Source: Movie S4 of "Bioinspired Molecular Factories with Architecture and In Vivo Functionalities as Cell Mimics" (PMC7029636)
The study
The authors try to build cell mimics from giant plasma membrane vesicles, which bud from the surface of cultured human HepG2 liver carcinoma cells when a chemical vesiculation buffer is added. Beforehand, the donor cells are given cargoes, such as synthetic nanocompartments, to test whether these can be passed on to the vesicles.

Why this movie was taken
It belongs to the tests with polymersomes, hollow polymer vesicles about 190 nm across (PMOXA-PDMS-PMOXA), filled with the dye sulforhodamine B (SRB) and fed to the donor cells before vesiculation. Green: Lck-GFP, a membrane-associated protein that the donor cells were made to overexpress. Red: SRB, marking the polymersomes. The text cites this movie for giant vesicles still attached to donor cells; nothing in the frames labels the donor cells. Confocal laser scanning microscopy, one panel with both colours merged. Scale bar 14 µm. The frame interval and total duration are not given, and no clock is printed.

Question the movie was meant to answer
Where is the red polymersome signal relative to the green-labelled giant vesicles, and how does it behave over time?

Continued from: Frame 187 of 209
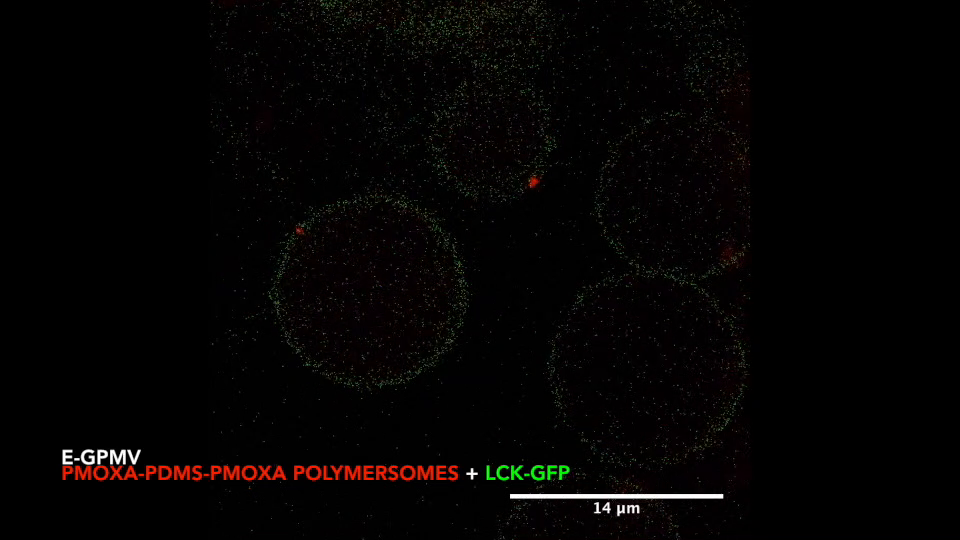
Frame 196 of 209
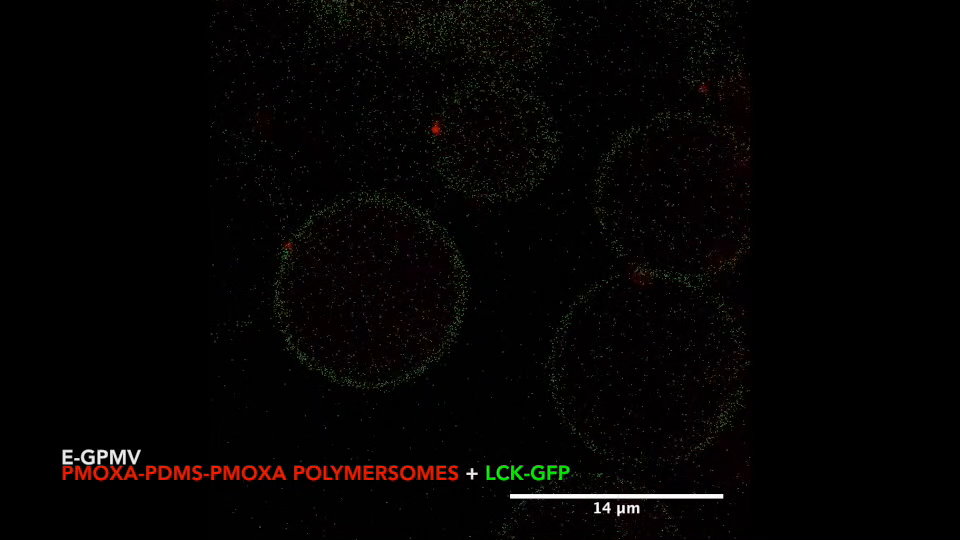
The polymersome on the smallest vesicle apparently makes its longest excursion yet, still without leaving the membrane. In two new scans, the SRB spot lies on the side facing the isolated vesicle, then on the side facing away from the two lower neighbours. If it is one particle, it travelled about 4.5 and 5 µm along the Lck-GFP rim, roughly two-fifths of the way round. Similar brightness and the absence of a second sharp spot there support that link, but cannot exclude a swap. Two steps in the same direction can occur in a random walk, so they do not establish transport.

At each stop the spot is centred on the Lck-GFP rim to within about 0.1 µm, which supports adhesion over a lumenal particle but does not say which face it is on.

On the isolated vesicle, a rim spot disappears for one scan and one reappears about 1.2 µm away, probably after leaving the focal plane. A blurred spot also returns near the contact between the neighbours. The vesicles keep their shape, and no entry is seen.

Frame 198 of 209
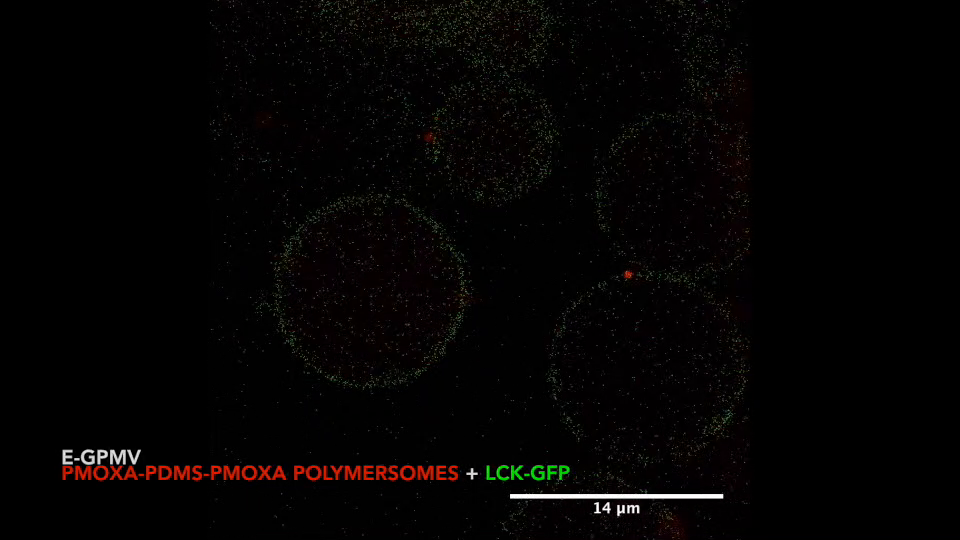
The polymersomes keep shifting along the vesicle membranes and through the focal plane, with only one new scan here. Where the two neighbouring vesicles meet, the broad SRB blur is replaced by a sharp, bright spot about 0.6 µm away, on the lower vesicle's rim in the open wedge beside the contact. If this is the same particle, it probably moved over curved membrane into focus. Its return to this region fits the brief slowing I suggested for the wedge, but does not show trapping.

At the smallest vesicle, the spot moves only about 0.7 µm after its two apparent steps of about 5 µm and dims at the outer part of the broad Lck-GFP band. Such uneven steps suit a random walk better than transport; sloping membrane, outer-face contact or partial detachment could all give that position.

The isolated vesicle loses its rim spot, while a faint one appears on the opposite side, probably a different particle. Its luminal haze persists, and no entry is seen.

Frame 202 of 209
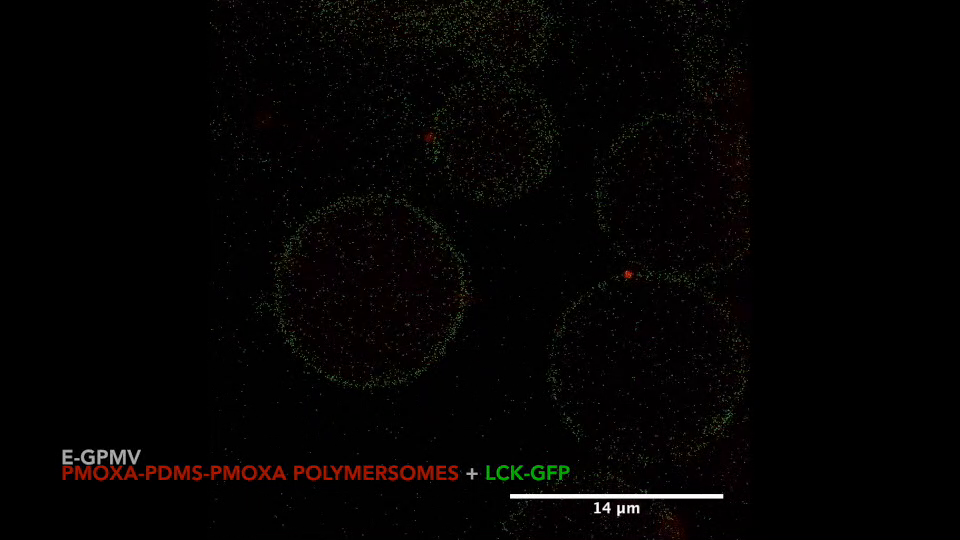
The vesicles and polymersomes show no biological change here. The SRB spots beside the vesicle contact and at the edge of the smallest vesicle stay exactly in place, and the noise speckle repeats, so this is the previous scan held while the caption fades. The bright particle therefore has not been shown to dwell in the wedge, and the spot at the outer part of the smallest vesicle's Lck-GFP band has not been shown to rebind or detach.

The held scan does show a faint, curved patch of Lck-GFP, about 1 µm across, just outside the isolated vesicle's rim on the side away from its neighbours. A faint Lck-GFP arc from another large vesicle meets the rim at this place throughout the scans so far, so the patch is probably membrane at that contact rather than a tether to a donor cell, and the isolated vesicle is not quite alone. Loose membrane adhesion remains the likeliest reading of the earlier scans, with entry still unproven.

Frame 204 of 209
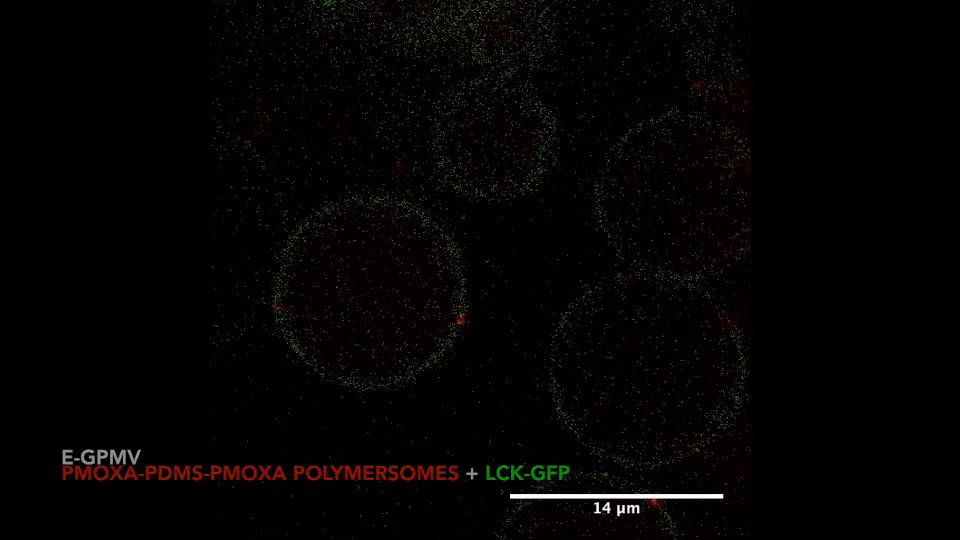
The polymersomes' hold on the vesicle membranes looks loose and possibly reversible in the one new scan here. The SRB spot at the outer part of the smallest vesicle's Lck-GFP band is gone, and a fainter one lies about 2.5 µm beyond its rim, in the medium toward the isolated vesicle. If they are the same particle, it detached and had probably been on the outer face. A separate external particle remains possible.

On the isolated vesicle, the faint rim spot is replaced by a sharp one about 1.5 µm along, probably the same particle sliding into focus. Another appears on the opposite rim, near where the small Lck-GFP patch was. That patch no longer stands out, so its extra signal was brief, although the adjoining vesicle's faint arc is still there when several scans are combined.

The bright particle beside the contact fades almost completely, either by leaving the focal plane or by moving away, so this scan does not say whether it is trapped there. A blur on the vesicle at the lower edge becomes a sharp rim spot. No entry is seen.

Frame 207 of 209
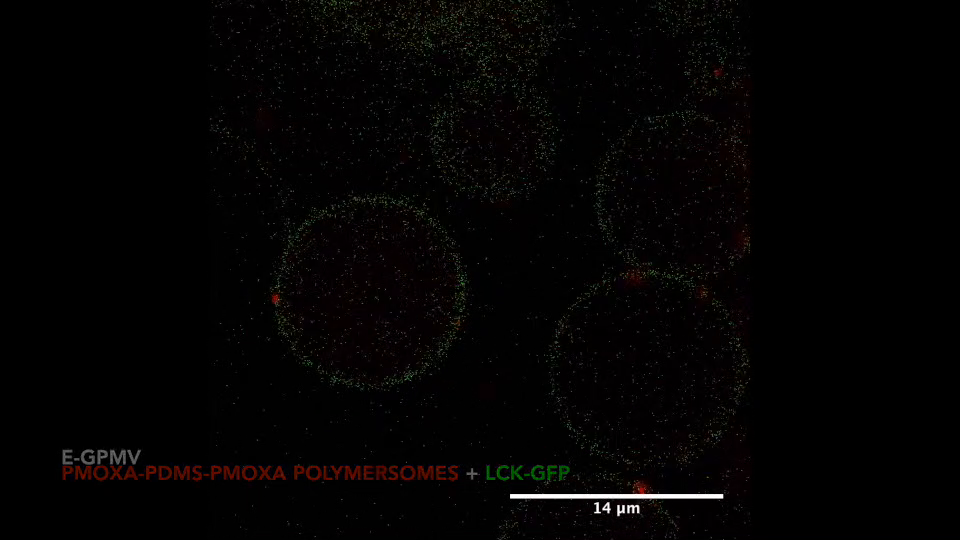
The polymersomes keep skating along the vesicle membranes in the single new scan here, with small steps at some sites and larger ones at others. On the isolated vesicle, the SRB spot facing away from the neighbours shifts only about 0.6 µm and brightens on the Lck-GFP rim. Meanwhile its counterpart on the opposite rim barely moves and fades, probably leaving focus. Such independent changes on one still membrane again suit loose adhesion.

On the lower neighbour, a sharp spot lies about 3 µm along the rim from the earlier blur, if it is the same particle. A bright SRB patch also returns beside the vesicle contact; the earlier particle may only have left focus, or another may have arrived.

The faint external spot moves less than 1 µm and dims without redocking, so reversible detachment stays unproven. No entry is seen, and the vesicles keep their shape.

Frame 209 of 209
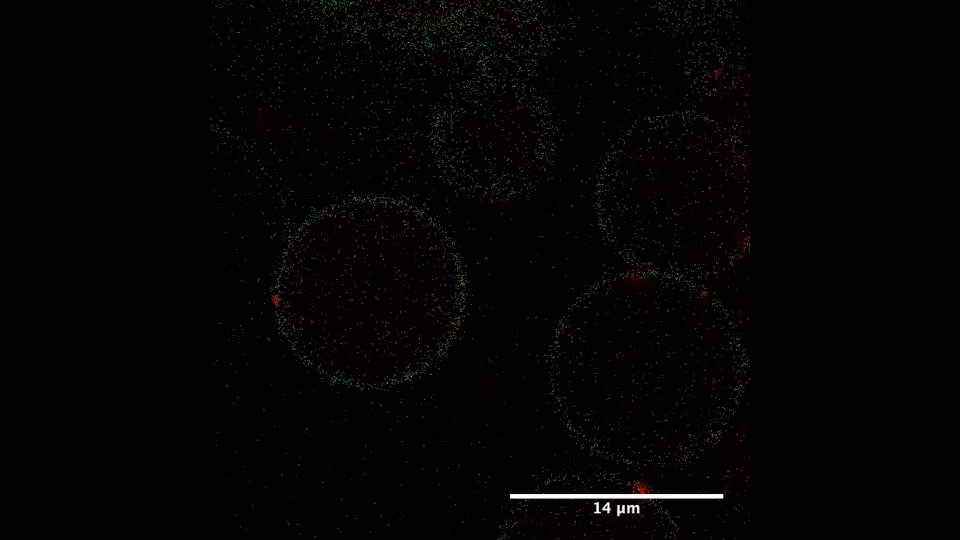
The vesicles and polymersomes show no biological change here: the SRB spots, Lck-GFP outlines and noise speckle all repeat, so the last scan is held while the caption fades. The bright spot on the isolated vesicle's rim has therefore not been shown to stop there.

Across the movie, most sharp SRB spots lay at Lck-GFP rims and shifted independently while the vesicles held their shape, best explained by loose membrane adhesion with lateral diffusion. On the three larger vesicles the spots centred on the rim to within about 0.1 µm. A bound 190 nm polymersome would be centred only about 0.1 µm to either side of the membrane, finer than this imaging readily resolves. The particles in the medium make outer-surface binding plausible, but inner-surface contact remains possible. The luminal haze, strongest in the isolated and smallest vesicles, may be free dye or unresolved cargo taken from the donor cell. No entry, docking or attachment neck was resolved.

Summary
Giant plasma membrane vesicles are blebs from donor cells: cytosol pressure probably inflates membrane that has lost its hold on the cortex. Lck-GFP marks their membrane, and SRB marks polymersomes fed to the cells beforehand. The vesicles were already inflated in frame 1 and kept their shape and place through frame 209. The movie has no clock, and its 209 frames hold only 49 separate scans, each shown for three to five frames, so rates cannot be given.

SRB spots first moved by frame 6. Away from the diffuse Lck-GFP region at the upper edge, 78 of 91 sharp spots lay within 0.6 µm of an Lck-GFP rim, a band covering only 16% of the area. They moved independently, with uneven steps and reversals (frames 40–187), and faded as if leaving focus. Thermal diffusion of loosely adhering particles on a fluid membrane probably explains this. Other particles appeared in the medium (frames 117–177, 203), and one blurred spot there never moved, so it was probably stuck. The isolated and smallest vesicles held the strongest luminal SRB haze throughout. I saw no vesicle forming, no particle entering or docking, and no neck to a donor cell.

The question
The movie answers this partly. Position is fairly clear: most sharp SRB spots lie at Lck-GFP rims (frames 31, 96, 198, 207), with fewer in the medium and none clearly roaming a lumen. In the study's companion liposome movie, by contrast, about four in five spots at one vesicle lay more than 0.6 µm inside the rim, so lumenal cargo can be recognised. Behaviour is also fairly clear: spots shift along rims between scans while the vesicles stay still (frames 57–109, 187–198), resembling a random walk, although identities between scans are uncertain.

Which side of the membrane they occupy is not resolved, because 0.1 µm either way is too fine for this imaging. The movie therefore does not show that polymersomes passed from cell to vesicle. It does not show attachment to donor cells either: none is identifiable here, whereas another polymersome movie of the study shows SRB-loaded cells surrounded by vesicles.

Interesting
First, polymersomes seem to stay near the membrane yet slide along it (throughout). This could mean weak adhesion to lipids or proteins, on either face. I am fairly confident of the association, less of its cause. Fast 3D tracking would measure diffusion; a membrane-impermeant SRB quencher, checked for entry into polymersomes and GPMVs, or polymersomes added to finished vesicles would test the side.

Second, the isolated and smallest vesicles have about twice the luminal SRB haze of the two touching neighbours (frames 1–209). The smallest has no brighter Lck-GFP rim than those neighbours, so signal bleed-through alone is unlikely; some donor cells may have released more dye, though focal depth could contribute. My confidence is moderate. Z-stacks, single-label controls and fluorescence correlation spectroscopy would separate free dye from polymersomes.

Third, an Lck-GFP-rich patch nearly 2 µm long wanders along the lower vesicle's rim over about 9 µm, in steps mostly under 1 µm, dropping out of the section around frames 83–104 (frames 14–198). It could be a membrane domain, a fold or a small adhering vesicle, and its wandering fits a mobile membrane. I am confident that it moves, not of what it is. A lipid-phase dye and z-stacks would separate these.

